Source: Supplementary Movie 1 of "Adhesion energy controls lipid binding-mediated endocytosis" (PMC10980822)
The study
The authors build a synthetic particle-receptor system in cultured cells to ask how multivalent binding to lipid-anchored receptors relates to membrane deformation and uptake. The particles (GEMs) are globular protein shells about 40 nm across, carrying 180 GFP copies. The receptor is an anti-GFP nanobody held in the outer leaflet of the plasma membrane by a GPI anchor.

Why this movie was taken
It is part of the first characterisation of the particles on living cells. CV1 cells (monkey kidney line) expressing the receptor were incubated with 2 µg of GEMs for 5 min at 37 °C, then filmed live on a spinning disk confocal microscope. One cell, one panel, shown in greyscale; white is GFP fluorescence from the GEMs. No membrane, nucleus or organelle marker is described for this movie. Which receptor affinity variant was used, and the exact focal plane, are not stated. 15 frames, 20 s apart, clock printed from 0 to 280 s. Scale bar 10 µm.

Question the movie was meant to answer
How is the GEM signal distributed over a receptor-expressing cell, and how, if at all, does it change or move over a few minutes?

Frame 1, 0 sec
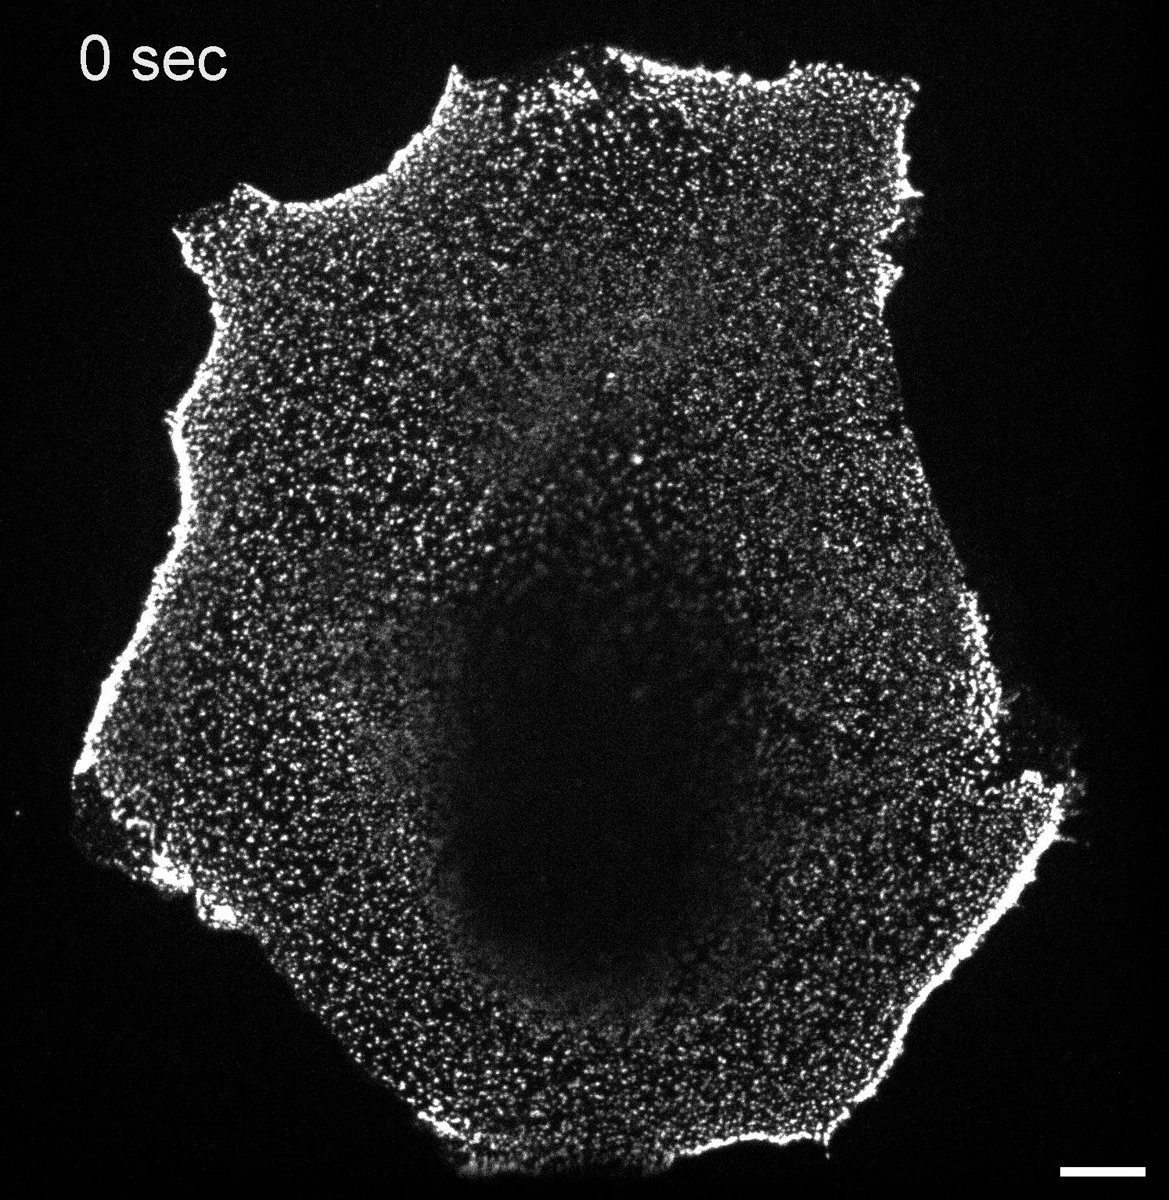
Receptor-expressing CV1 cells display an anti-GFP nanobody on their outer leaflet, tethered only by a GPI lipid. A GEM carries 180 GFPs, so one particle can engage many of these mobile receptors, as multivalent viruses and toxins engage glycolipids. Because the receptor has no cytosolic tail to recruit a coat, any inward bending would have to come largely from adhesion wrapping membrane around the 40 nm shell. The movie asks where bound particles sit and how they move. It cannot resolve the wrapping itself.

After five minutes of exposure, this widely spread cell is already heavily loaded. GEMs stud its surface as thousands of separate puncta, each a single particle or a small cluster, while the surrounding medium is nearly dark, as expected if the signal is receptor-bound. Puncta merge into a dense band along several smooth, inward-curving edges, where particles may accumulate or a steep or folded membrane stacks them in projection. Faint, sparsely labelled protrusions extend beyond the band at some corners, with thin fibres nearby; they may be recently extended lamella. The dim oval is probably the thick nuclear region, its upper membrane out of focus, rather than a receptor-free zone. One frame cannot separate surface particles from those just internalised.

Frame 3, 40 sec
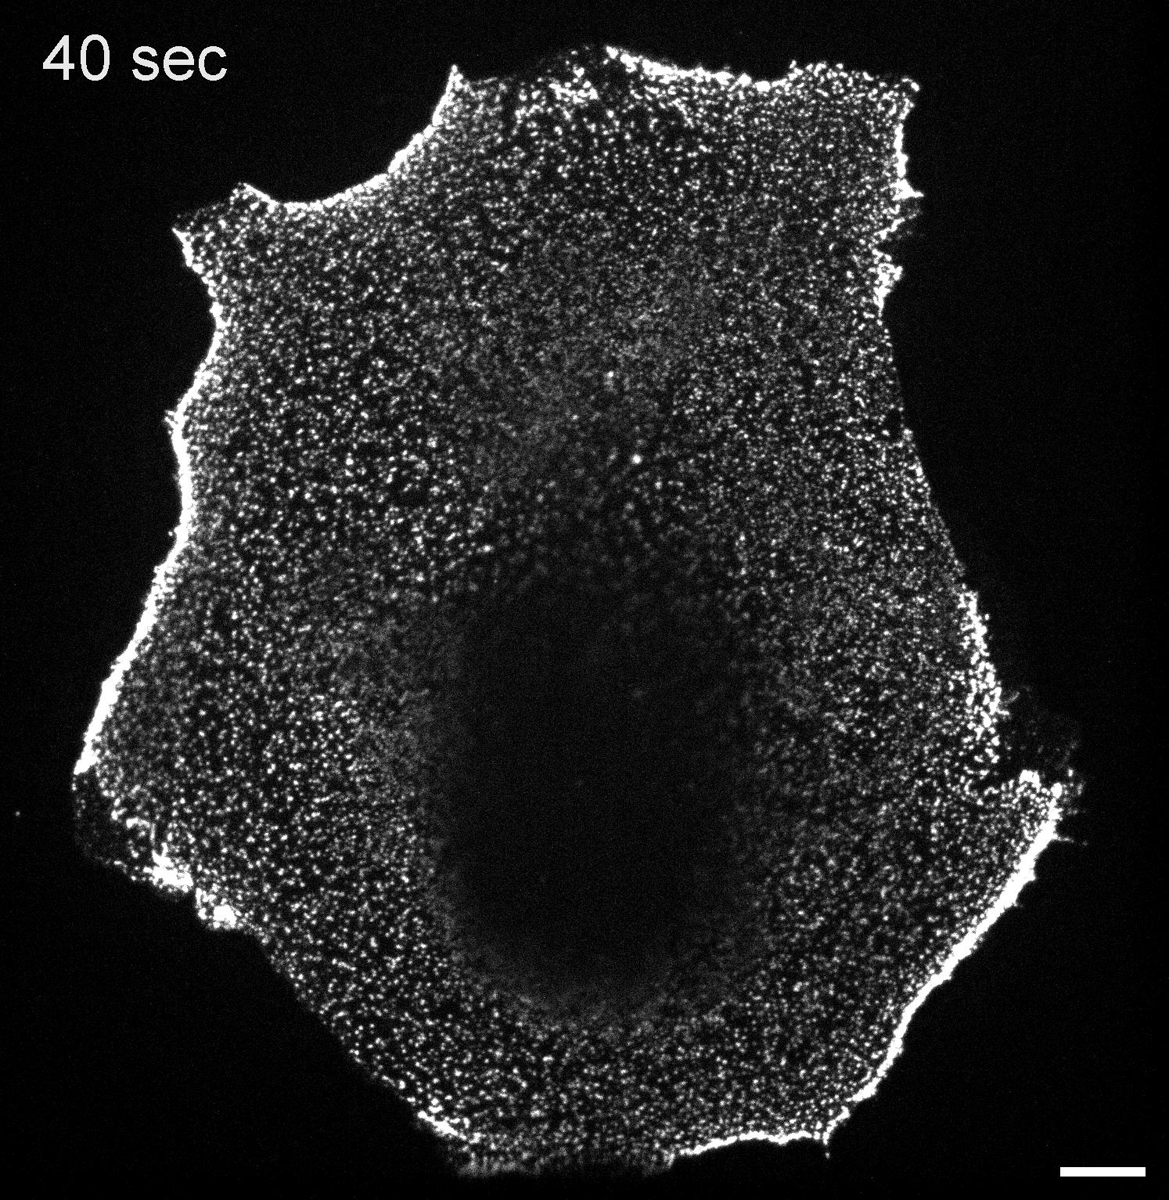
Bound GEMs barely diffuse, so the surface pattern at 40 s is largely the pattern at 0 s. Over the cell body about 95% of the brightest quarter of puncta reappear within a quarter of a micrometre 20 s later. Only about half of the faintest quarter do, so a more mobile faint population remains possible.

In other cells, free GPI-anchored proteins diffuse at roughly 0.1 to 0.6 µm²/s (PMC5691105), which would carry them several micrometres in this time, so most of these particles are far slower or confined. Probably each GEM engages many nanobodies, adding drag; partial wrapping, trapping in membrane pits, coupling to cortical actin or confinement against the substrate could also contribute. Stillness alone does not show uptake, and no new perinuclear accumulation appears.

One corner has begun to give way. Beside the sparse lamella it moves inward by about 0.3 µm, carrying its GEMs in formation, and the tip spot of the fibre below it moves inward too. The lamella itself does not clearly advance, so the idea of recent extension remains unsupported; the fibre could equally be a retraction fibre.

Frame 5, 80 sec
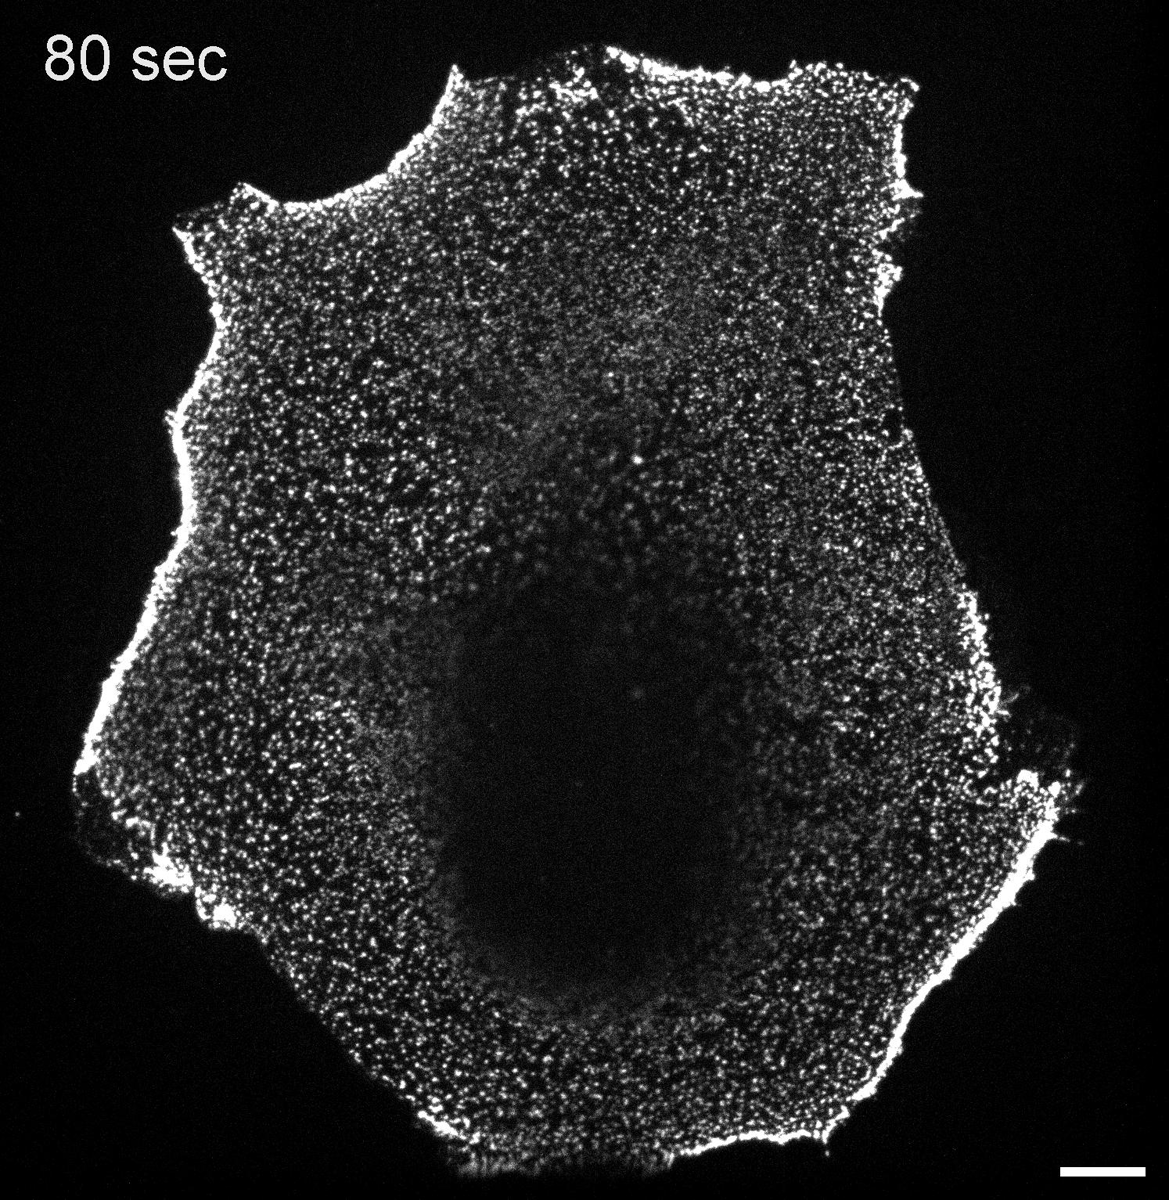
The corner beside the sparse lamella keeps giving way, and its bound GEMs ride with it. Its clusters move inward by roughly 0.3 µm in this interval with their order intact. The adjoining margin follows by less and less with distance, about 0.2 µm some 8 µm farther down and 0.1 µm at 17 µm, while the margin on the other side of the lamella hardly moves. Such graded motion is local rather than drift, and fits a margin pulled in by cortical tension, though no force is reported here.

The fibre's tip spot moves inward by about half a micrometre, more than the edge at its base, so the fibre shortens slightly. A retraction fibre fixed to the substrate should keep its tip in place, but a GEM sliding along it would look the same.

Over the cell body most GEMs keep their places, as does one bright punctum at the nuclear edge, so confinement is not limited to the margin. The lamella's rim is a little easier to see but remains poorly labelled, so neighbouring GEMs are not spreading freely into it. There is no clear perinuclear build-up.

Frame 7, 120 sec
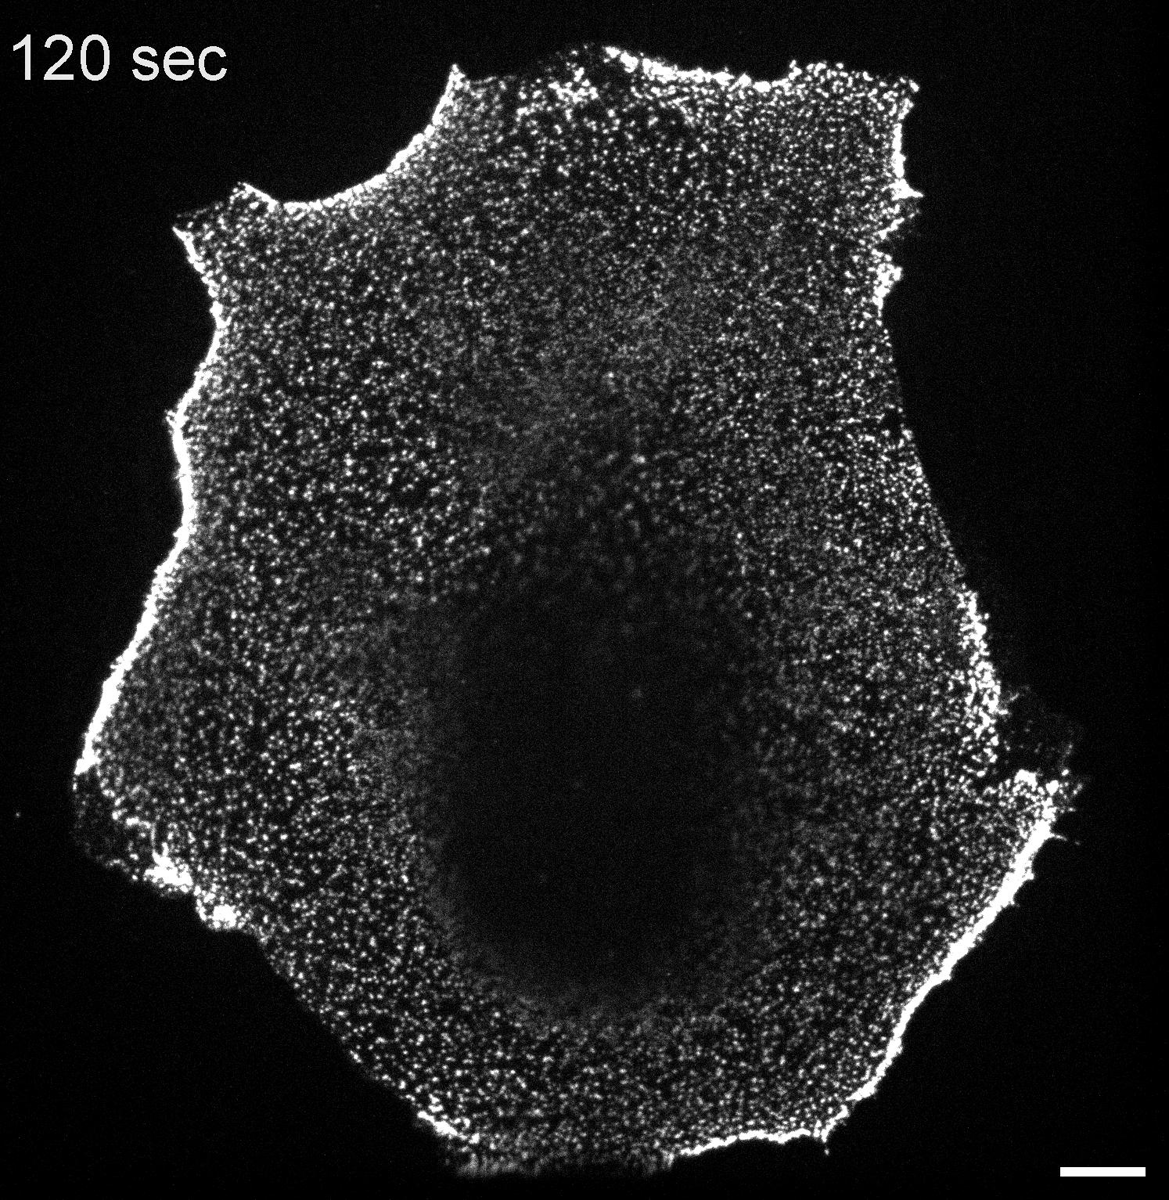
The corner beside the sparse lamella keeps retreating slowly, and its bound GEMs go with it. Its outermost clusters shift inward by another 0.3 µm or so with their order largely intact, and clusters 3 to 6 µm behind it follow by about 0.2 µm. Moving together like this fits particles carried with membrane and cortex better than independent diffusion. The pull fades along the margin, to about 0.1 µm some 17 µm farther down. The fibre just below the corner again shortens slightly, its tip spot moving inward a little more than the edge at its base.

Elsewhere most GEMs keep their places among their neighbours, with bright puncta typically displaced by only about 0.1 µm over the interval, so slow GEMs are found in the interior as well as at the margin. The faintest puncta are recognised less reliably, and some of these may be more mobile. The punctum at the nuclear edge dims by 120 s, perhaps leaving focus. Overall load is steady, without clear perinuclear build-up, so neither large-scale loss nor bulk inward transport is evident.

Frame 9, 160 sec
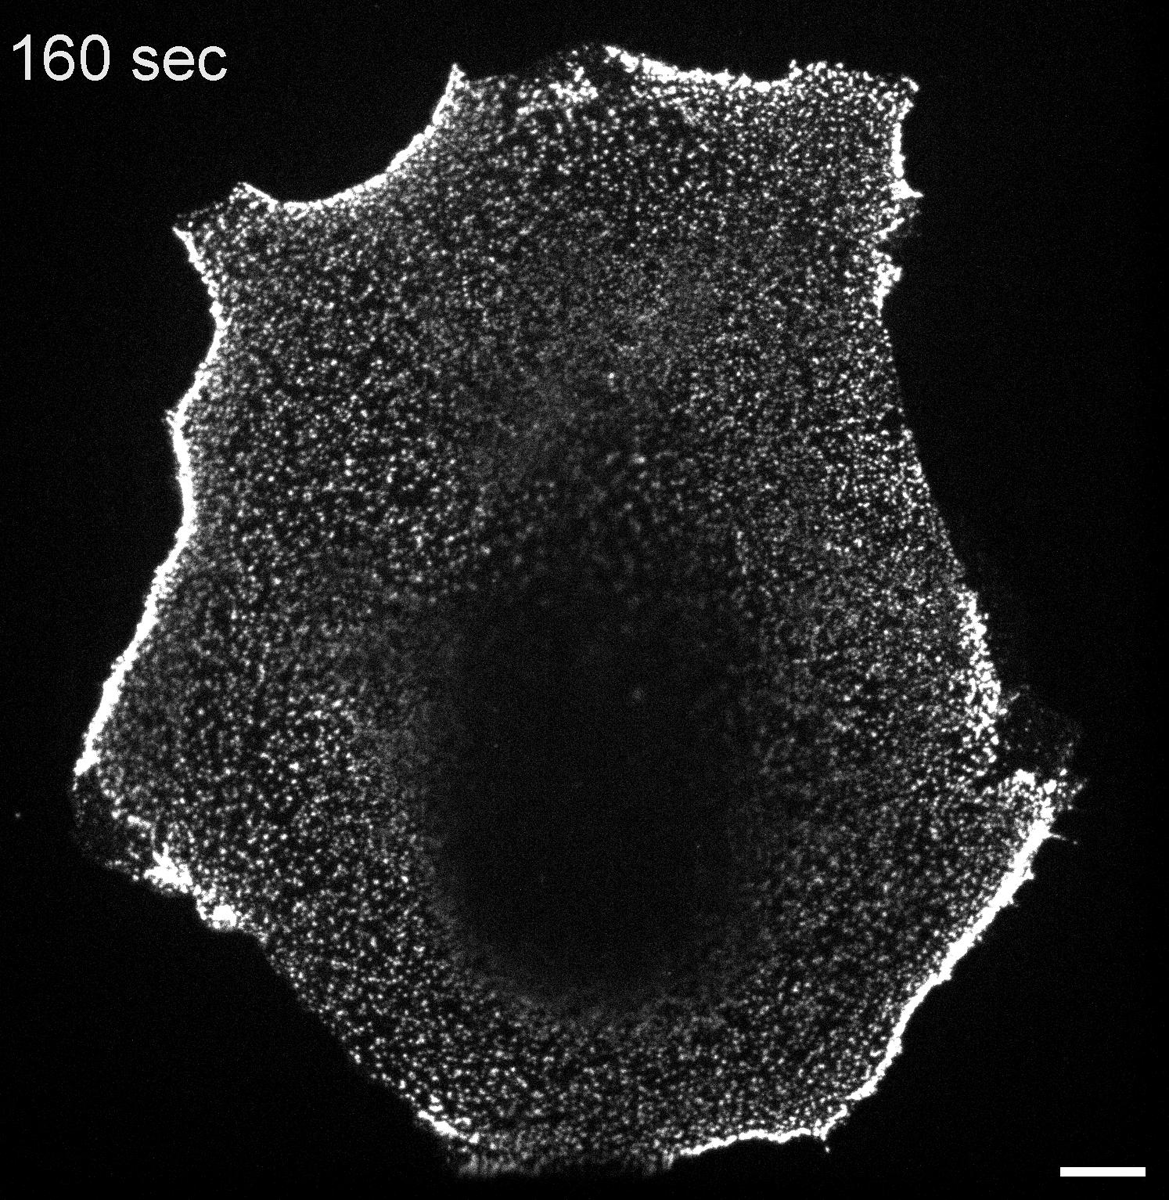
The corner beside the sparse lamella continues its slow retreat and still carries bound GEMs with it. Its clusters move inward by another 0.2 µm or so without losing their order, slightly less than before, and those 3 to 6 µm behind follow almost as far. The margin 17 µm farther down now hardly moves. The fibre's tip spot moves inward by about a quarter of a micrometre, again farther than the edge at its base, so the fibre is both carried and shortened. A GEM travelling inward along it is an alternative: HPV-16 particles do this on filopodia and retraction fibres by coupling to actin flow, although SV40 only diffused there (PMC2518865).

Between the far margin and the nucleus, bright puncta keep their positions relative to one another, while the faintest are harder to follow. Bright puncta may be multi-particle clusters, but brightness also simply makes them easier to recognise; internalised particles could also sit still. The lamella remains sparse but shows more discrete puncta than at the start, while the far side of the cell has dimmed slightly. There is no perinuclear accumulation.

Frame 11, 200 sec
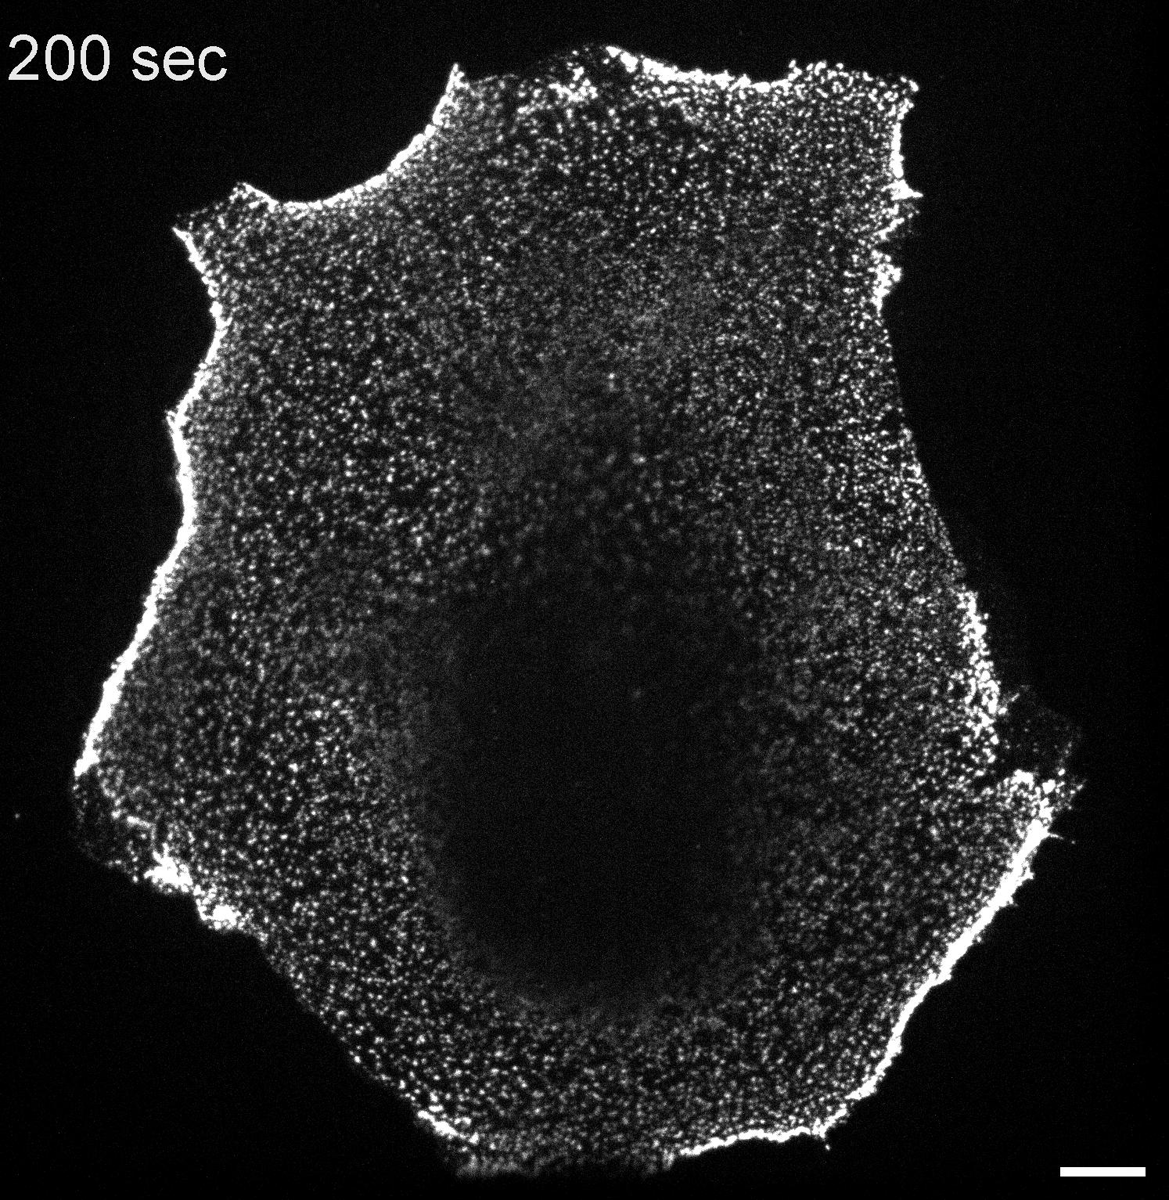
The retreat of the corner beside the lamella is slowing: its bound GEMs still move inward in formation, but by just under 0.2 µm, less than in each earlier interval. Clusters 3 to 6 µm behind move as far, so a whole patch of margin is still sliding rather than the tip alone. The small fibre's tip spot moves about a quarter of a micrometre, farther than the edge beside its base, so it continues to shorten. A slowing local retreat fits cortical tension coming into balance with the remaining adhesion, though neither is labelled.

Over the cell body between the far margin and the nucleus, most recognisable GEMs are effectively immobile. Bright puncta and a short linear row keep their positions through the interval. The row may mark particles lined up along a membrane fold or an underlying cytoskeletal fibre. The faintest puncta remain hard to pair.

Puncta between the far margin and the nucleus look slightly fainter, with no matching perinuclear gain, while the side toward the lamella keeps its brightness. Such uneven dimming suggests a focus or tilt change more than bleaching or uptake. The lamella remains far sparser than the adjoining body.

